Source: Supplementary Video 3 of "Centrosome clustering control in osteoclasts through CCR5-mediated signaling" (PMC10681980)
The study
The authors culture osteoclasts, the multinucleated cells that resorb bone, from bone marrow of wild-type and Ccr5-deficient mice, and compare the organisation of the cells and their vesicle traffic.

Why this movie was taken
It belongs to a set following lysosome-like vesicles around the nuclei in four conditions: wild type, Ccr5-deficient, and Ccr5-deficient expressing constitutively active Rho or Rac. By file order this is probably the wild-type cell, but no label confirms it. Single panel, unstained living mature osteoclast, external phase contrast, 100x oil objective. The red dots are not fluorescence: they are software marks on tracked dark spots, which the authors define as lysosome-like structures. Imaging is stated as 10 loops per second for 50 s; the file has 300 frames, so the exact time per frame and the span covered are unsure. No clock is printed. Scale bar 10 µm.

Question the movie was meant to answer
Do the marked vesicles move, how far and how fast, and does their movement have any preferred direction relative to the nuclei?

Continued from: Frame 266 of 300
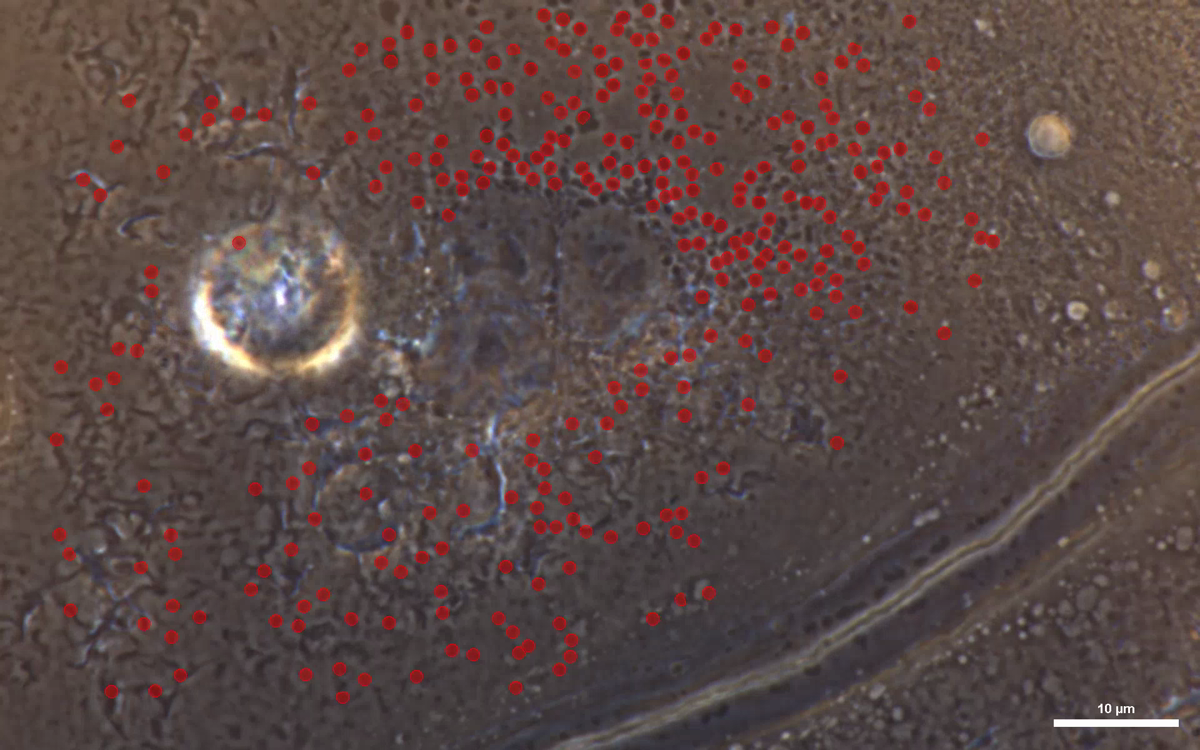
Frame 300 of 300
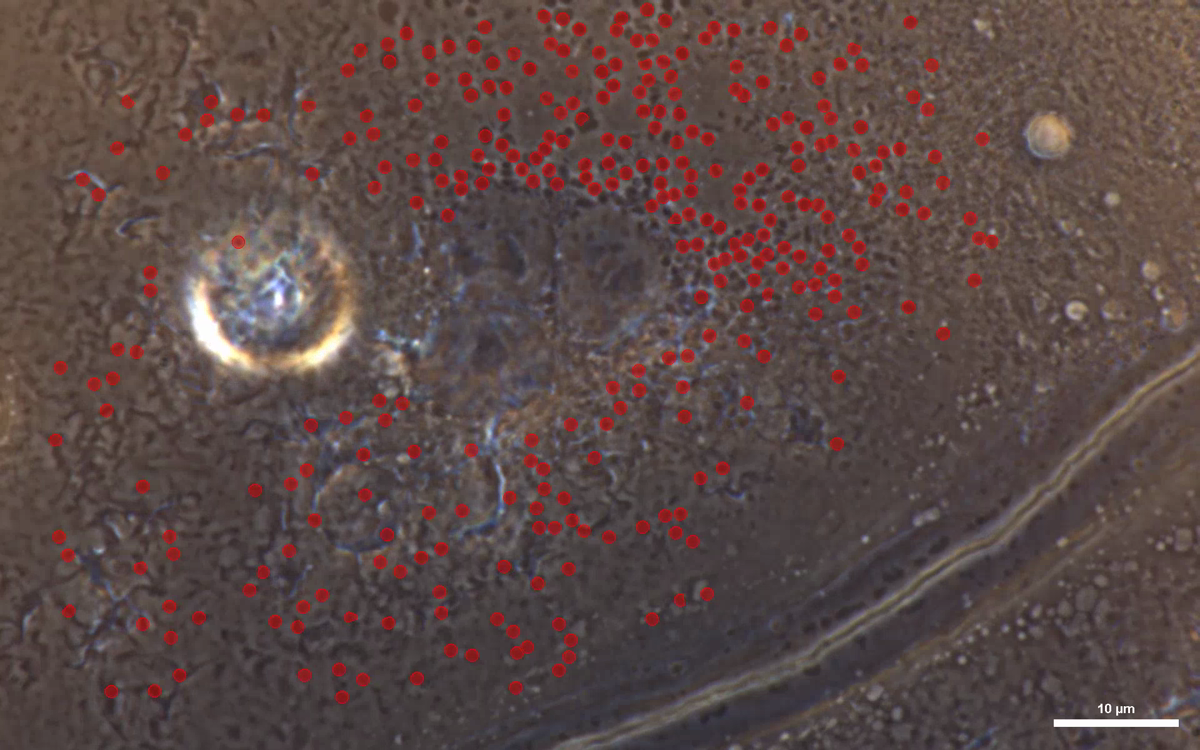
The osteoclast ends the movie with its marked vesicles close to where they began. They share a drift of about 0.1 µm with the nuclei and thread-like organelles, and the few that deviate do so by no more than about 0.3 µm. The perinuclear crowd keeps its spacing. Across the movie, the isolated steps never built into sustained runs or a shared heading relative to the nuclei. The vesicles' spread relative to the cytoplasm nevertheless kept growing, roughly as the square root of time, with no plateau. A fixed tether or rigid cage would give a plateau, so slow undirected wander, perhaps carried by remodelling cytoplasm, is the better reading; drift of the tracking marks could add to it. Paused or unmarked fast vesicles could be missed. One cell cannot show what CCR5 contributes.

The refractile sphere creeps roughly 0.3-0.4 µm further, partly away from the nuclei, much more slowly than in its last two slides. The rim leading in the direction of its earlier slides fades and breaks up, while the bright crescent on the trailing side and the side away from the nuclei stays sharp, and the inner folds become finer. A slow roll or tilt, with membrane remodelling, could do this. The vesicle mark overlapping its edge does not follow, which again modestly favours a rounded cell lying on top.

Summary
Mature osteoclasts are multinucleated cells that resorb bone. In work on other osteoclasts, lysosome-related organelles depend on microtubules and fuse with the bone-facing membrane (PMC9945426), while Rho- and Rac-regulated actin shapes adhesion and membrane. The 300 frames would span 30 s at the stated 10 per second; two companion movies have 497-500 frames, matching the stated 50 s, so 30 s is likely but unconfirmed.

In this cell, the marked vesicles crowd on one side of probably three clustered nuclei and thin out elsewhere, and this pattern survives to the end. Most share a net drift of about 0.8 µm with the nuclei, probably mainly stage movement. Relative to the cytoplasm, the median mark ends only 0.2 µm from its start. About one in eight exceeds 0.5 µm, and the largest movers reach about 1 µm, in the outer cytoplasm and beside the bright folds near the sphere.

The refractile sphere is livelier. It slides away from the nuclei until about frame 55, returns partway by frame 112, then slides again around frames 226-266 (about 23-27 s at 10 per second), ending roughly 2.5 µm from its start. Slow undirected wander best describes the vesicles; a rigid tether or cage is not supported, because their spread keeps growing with no plateau.

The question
The movie answers in part. The marked vesicles move, but slowly: net speeds are about 0.01 µm/s for the median and at most about 0.04 µm/s if the movie lasts 30 s. Lysosome runs in another cell type go at about 0.6 µm/s for at least 1.5 s (PMC3908945). Such a run would cover more than 1 µm in 20 frames at 10 per second; no well-separated mark exceeded about 0.5 µm. Unmarked dark spots gave no such run either, though faint fast ones would often be missed. There is no preferred direction: mean displacement toward or away from the nuclei is zero within error, and the larger movers split evenly (20 outward, 18 inward). The three companion movies show similarly small net displacements, but with one cell each, no confirmed genotype and possible drift of the marks, this cannot show CCR5's effect. Phase contrast does not prove lysosomal identity.

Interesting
First, the refractile sphere moves back and forth and remodels (frames 1, 55, 112, 188, 244, 300), and by frame 300 it overlaps a vesicle mark that does not follow. A companion movie shows similar haloed spheres, one with an inner ring around a dark centre that closes and reopens. This suggests a rounded or dying cell on top of the osteoclast, rather than a vacuole; confidence is moderate. Focal stacks with a membrane dye and a cell-death dye would test it.

Second, thread-like organelles and membrane folds change over the whole movie more than the vesicle pattern does, most strongly in the outer cytoplasm and least at the nuclei and cell margin. Between the sphere and nuclei, beads and a streak already present link into a branched chain between frames 74 and 112, which persists. Mitochondria or membrane may be remodelling and gently carrying vesicles; confidence is moderate, since sharpness stays nearly steady in several regions but focus could contribute locally. Mitochondrial and membrane dyes would separate these.

Third, the vesicle crowd is one-sided around the nuclei. Osteoclasts nucleate microtubules at the nuclear envelope as well as at centrosomes (PMC12863296), so it could mark a microtubule-organising region or a polarised store; confidence is moderate for the pattern, low for the cause. LysoTracker with tubulin labelling, then nocodazole, would test this.

